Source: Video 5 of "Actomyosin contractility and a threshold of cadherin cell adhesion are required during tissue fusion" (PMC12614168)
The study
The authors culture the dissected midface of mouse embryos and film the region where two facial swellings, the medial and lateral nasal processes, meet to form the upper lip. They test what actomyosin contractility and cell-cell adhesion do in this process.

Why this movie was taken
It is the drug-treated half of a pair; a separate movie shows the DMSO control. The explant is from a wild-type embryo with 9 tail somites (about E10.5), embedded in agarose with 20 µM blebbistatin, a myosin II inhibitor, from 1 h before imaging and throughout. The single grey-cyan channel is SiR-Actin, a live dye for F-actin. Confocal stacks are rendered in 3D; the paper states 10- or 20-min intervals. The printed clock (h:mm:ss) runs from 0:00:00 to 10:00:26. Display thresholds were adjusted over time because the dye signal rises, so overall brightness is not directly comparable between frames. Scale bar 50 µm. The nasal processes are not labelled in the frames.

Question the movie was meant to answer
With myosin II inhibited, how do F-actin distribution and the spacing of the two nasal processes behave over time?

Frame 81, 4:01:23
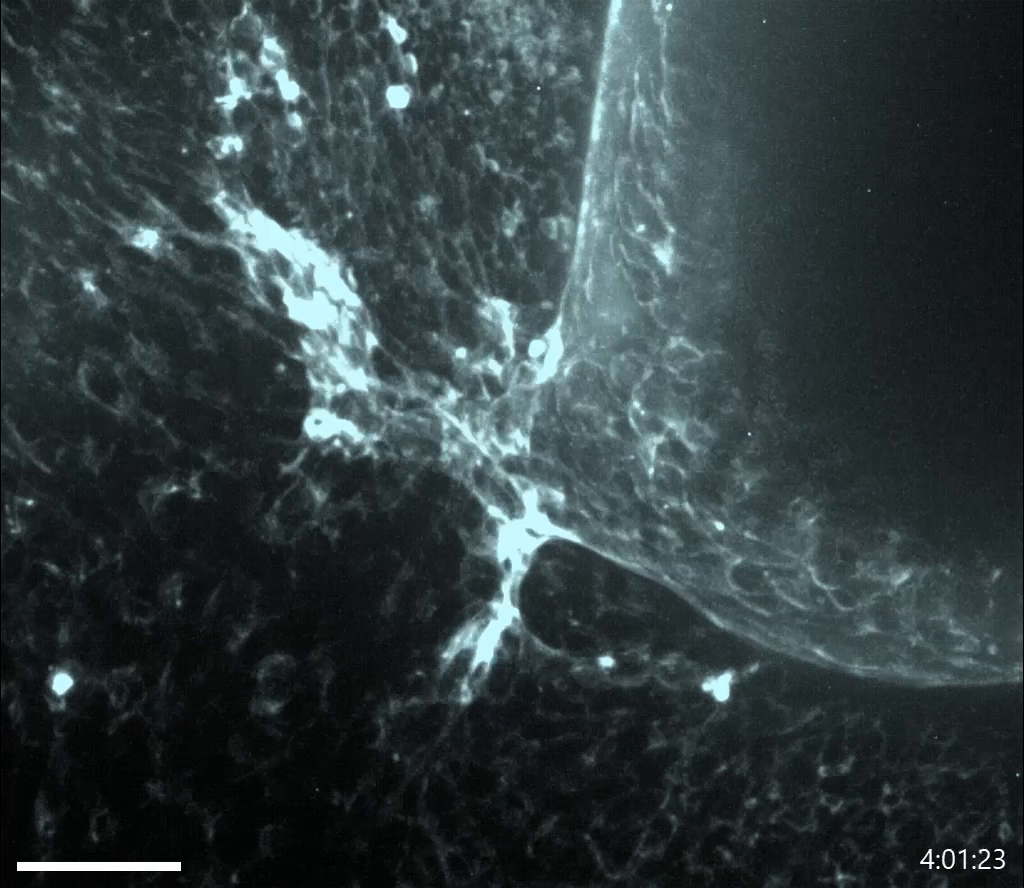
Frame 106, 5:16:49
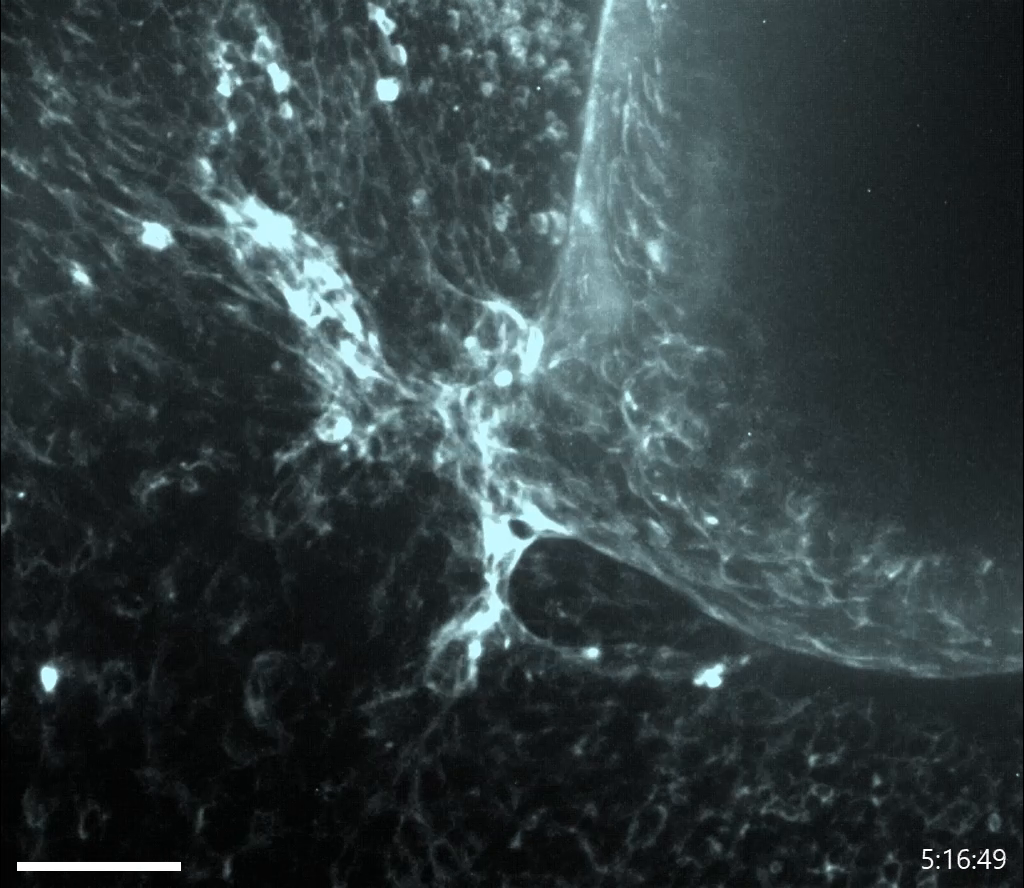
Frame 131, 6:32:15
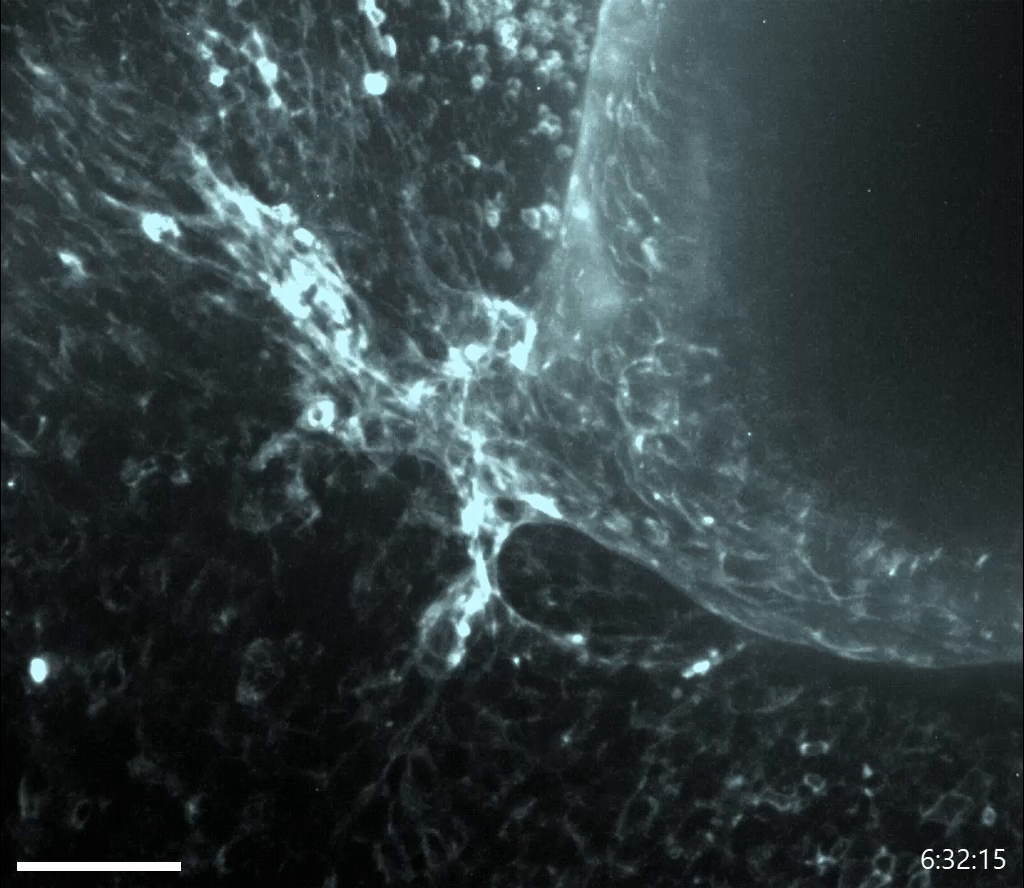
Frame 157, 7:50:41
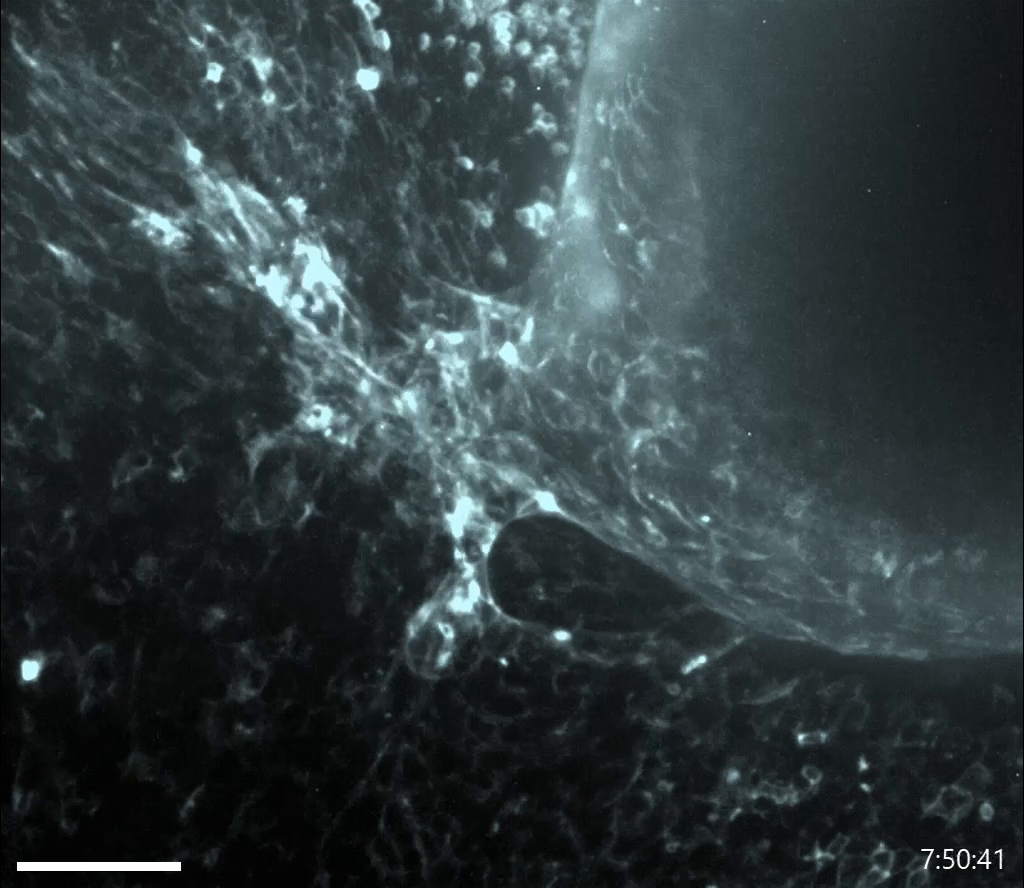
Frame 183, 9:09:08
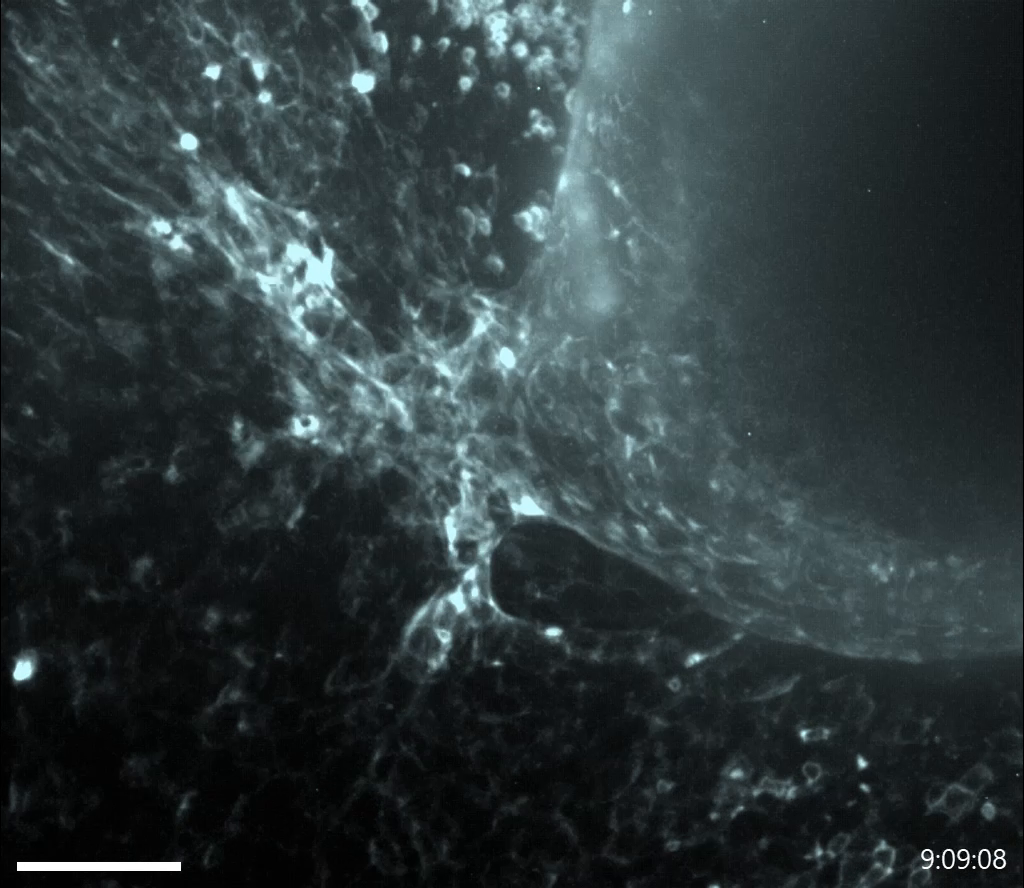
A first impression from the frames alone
Actin-rimmed round bodies emerge, spaced fairly evenly, within one fine-meshed epithelial patch. Seen: the patch has much smaller outlines than its surroundings from frame 1. Faint round bodies appear in it from about 3:30, are distinct by 4:31, and persist to 10:00 as many similar-sized, separate bodies, with no clear equivalent on the right-hand tissue. Known: pseudostratified epithelia such as the nasal pit round up for mitosis at the apical surface, and myosin II inhibition blocks cytokinesis. Inference: this may be an accumulation of apically rounded cells that cannot finish or leave division, or apical blebs or domes swelling from cells whose cortex lacks contractile resistance. The even spacing and restriction to one patch argue against randomly settled debris. Rising dye signal or tissue moving into the imaged depth could also reveal pre-existing structures.

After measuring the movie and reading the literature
Actin-bright bodies appear on drug-treated nasal rim
In one mouse face explant treated with a myosin-blocking drug, fifteen tracked small actin-bright bodies became brighter than their surroundings over several hours in a finely meshed patch beside the nostril pit, but whether the drug causes this, and whether they are dying, shed, swollen or dividing cells, is untested.

What cannot be tested comes first. There is one blebbistatin explant here, no nuclear or death marker, no depth view, and the DMSO partner does not frame the same epithelium. Cause and cell identity are therefore open.

What is seen: on the lateral nasal process beside the nasal pit, a finely meshed patch acquires actin-bright bodies. All 15 of 15 tracked bodies end brighter than nearly all random points in the patch, against 1 of 15 at the start; median ratio to background rises from 1.14 to 2.13. The bodies were selected at the end, so a second count matters: blobs above twice background go from 0-2 through frame 100 to 11-12 at the end. Several measurements temper this. At looser thresholds the rise is about twofold; two other detectors gave no rise; and 6 of 15 tracks have appreciable contrast by frame 36. Emergence is thus a gradual gain in contrast, not a clean appearance at 3:30.

Two descriptions fail. Even spacing is not supported by unselected peaks. The bodies are not uniform: most are 3-6 um, with caps, tails, rings and clusters up to 9 um. Restriction to one patch was tested only against the front of the medial process, where general contrast also falls.

Drug dependence is not shown. In untreated Video 1, the one comparable area, blobs also rise, from 0 to 3 by about 10 h, at lower density. Smaller puncta emerge on pit-facing medial tissue in both untreated movies. The ROCK-inhibitor explant gains bright bodies, but its DMSO control is equally dense.

Mitotic arrest, the first reader's main idea, fits poorly: small size, irregular shape and slow brightening. My best guess is rounded, shedding or fragmenting cells in a deteriorating epithelium, at about 40%, with a general culture or dye effect close behind. Changing depth is possible, since the tissue drifts and mesh contrast falls.

The paper's Fig. 2B shows this explant but leaves the bodies unmarked; Fig. 8 describes F-actin-rich rounded, detaching cells after adhesion loss, at the fusion region. That is the nearest known result. In mouse neural tube, ROCK inhibition produces apical F-actin accumulation. What remains new is a location in one explant, a low-value lead. Caspase-3, phospho-histone and junction stains with side views, in paired explants over the pit wall, would decide it.

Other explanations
1. Culture or SiR-Actin effect independent of drug, about 30%. For: the untreated LNP mesh goes 0 to 3 blobs >2.0x, and puncta emerge in Videos 1 and 2. Against: lower density, smaller puncta; one explant each.
2. Tissue moving through the imaged volume or display-floor changes revealing existing structures, about 15%. For: 19-36 um drift, falling mesh contrast, 6/15 tracks with early contrast. Against: a simple contrast stretch should raise, not lower, mesh contrast; the bodies keep recognisable shapes while brightening. Cannot be excluded without the z-stack.
3. Apical blebs or domes, about 10%: size and caps fit; no side view.
4. Arrested mitotic cells, under 5%: mostly 3-6 um and non-spherical, with slow brightening; expected size near 10 um is established knowledge, not measured here.
5. Loose debris settling, under 5%: bodies start as dim spots moving with tissue.

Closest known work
Nearest opened: PMC12614168 (source, passages and figures): F-actin-rich rounded, detaching cells, some cCasp3+; same appearance class, different cause (adhesion loss) and place (fusion junction). What is left as new is only their slow appearance in a pit-facing LNP patch of one blebbistatin explant. PMC4510849 (opened, passages): in mouse neural tube, ROCK inhibition gives apical F-actin accumulation and junction disturbance; blebbistatin does not affect spinal closure but causes exencephaly; the passages read describe no discrete bodies. Not opened, abstract openings only: PMC6633395 (ROCK inhibition enlarges apical areas), PMC8854694 (apical daughters delaminate without ASPP2), PMC4886532 (blebbistatin aggregates and cytotoxicity), PMC9188751 (extrusion and apoptosis in palate fusion).

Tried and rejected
A LoG detector with normalised contrast gave flat counts and did not register a change visible by eye. A first size/spacing script returned no output; its replacement gave 1.8x peak counts that did not rise, because early mesh peaks pass its threshold. The background-ratio detector that does show the rise was written after these, so the choice of detector is not blind. Even spacing: not supported. Simple gain increase alone: rejected; changed depth or display floor: not excluded. Mitotic arrest: judged unlikely, no marker. Drug specificity: could not be tested, and the one comparable untreated area partly counts against it.

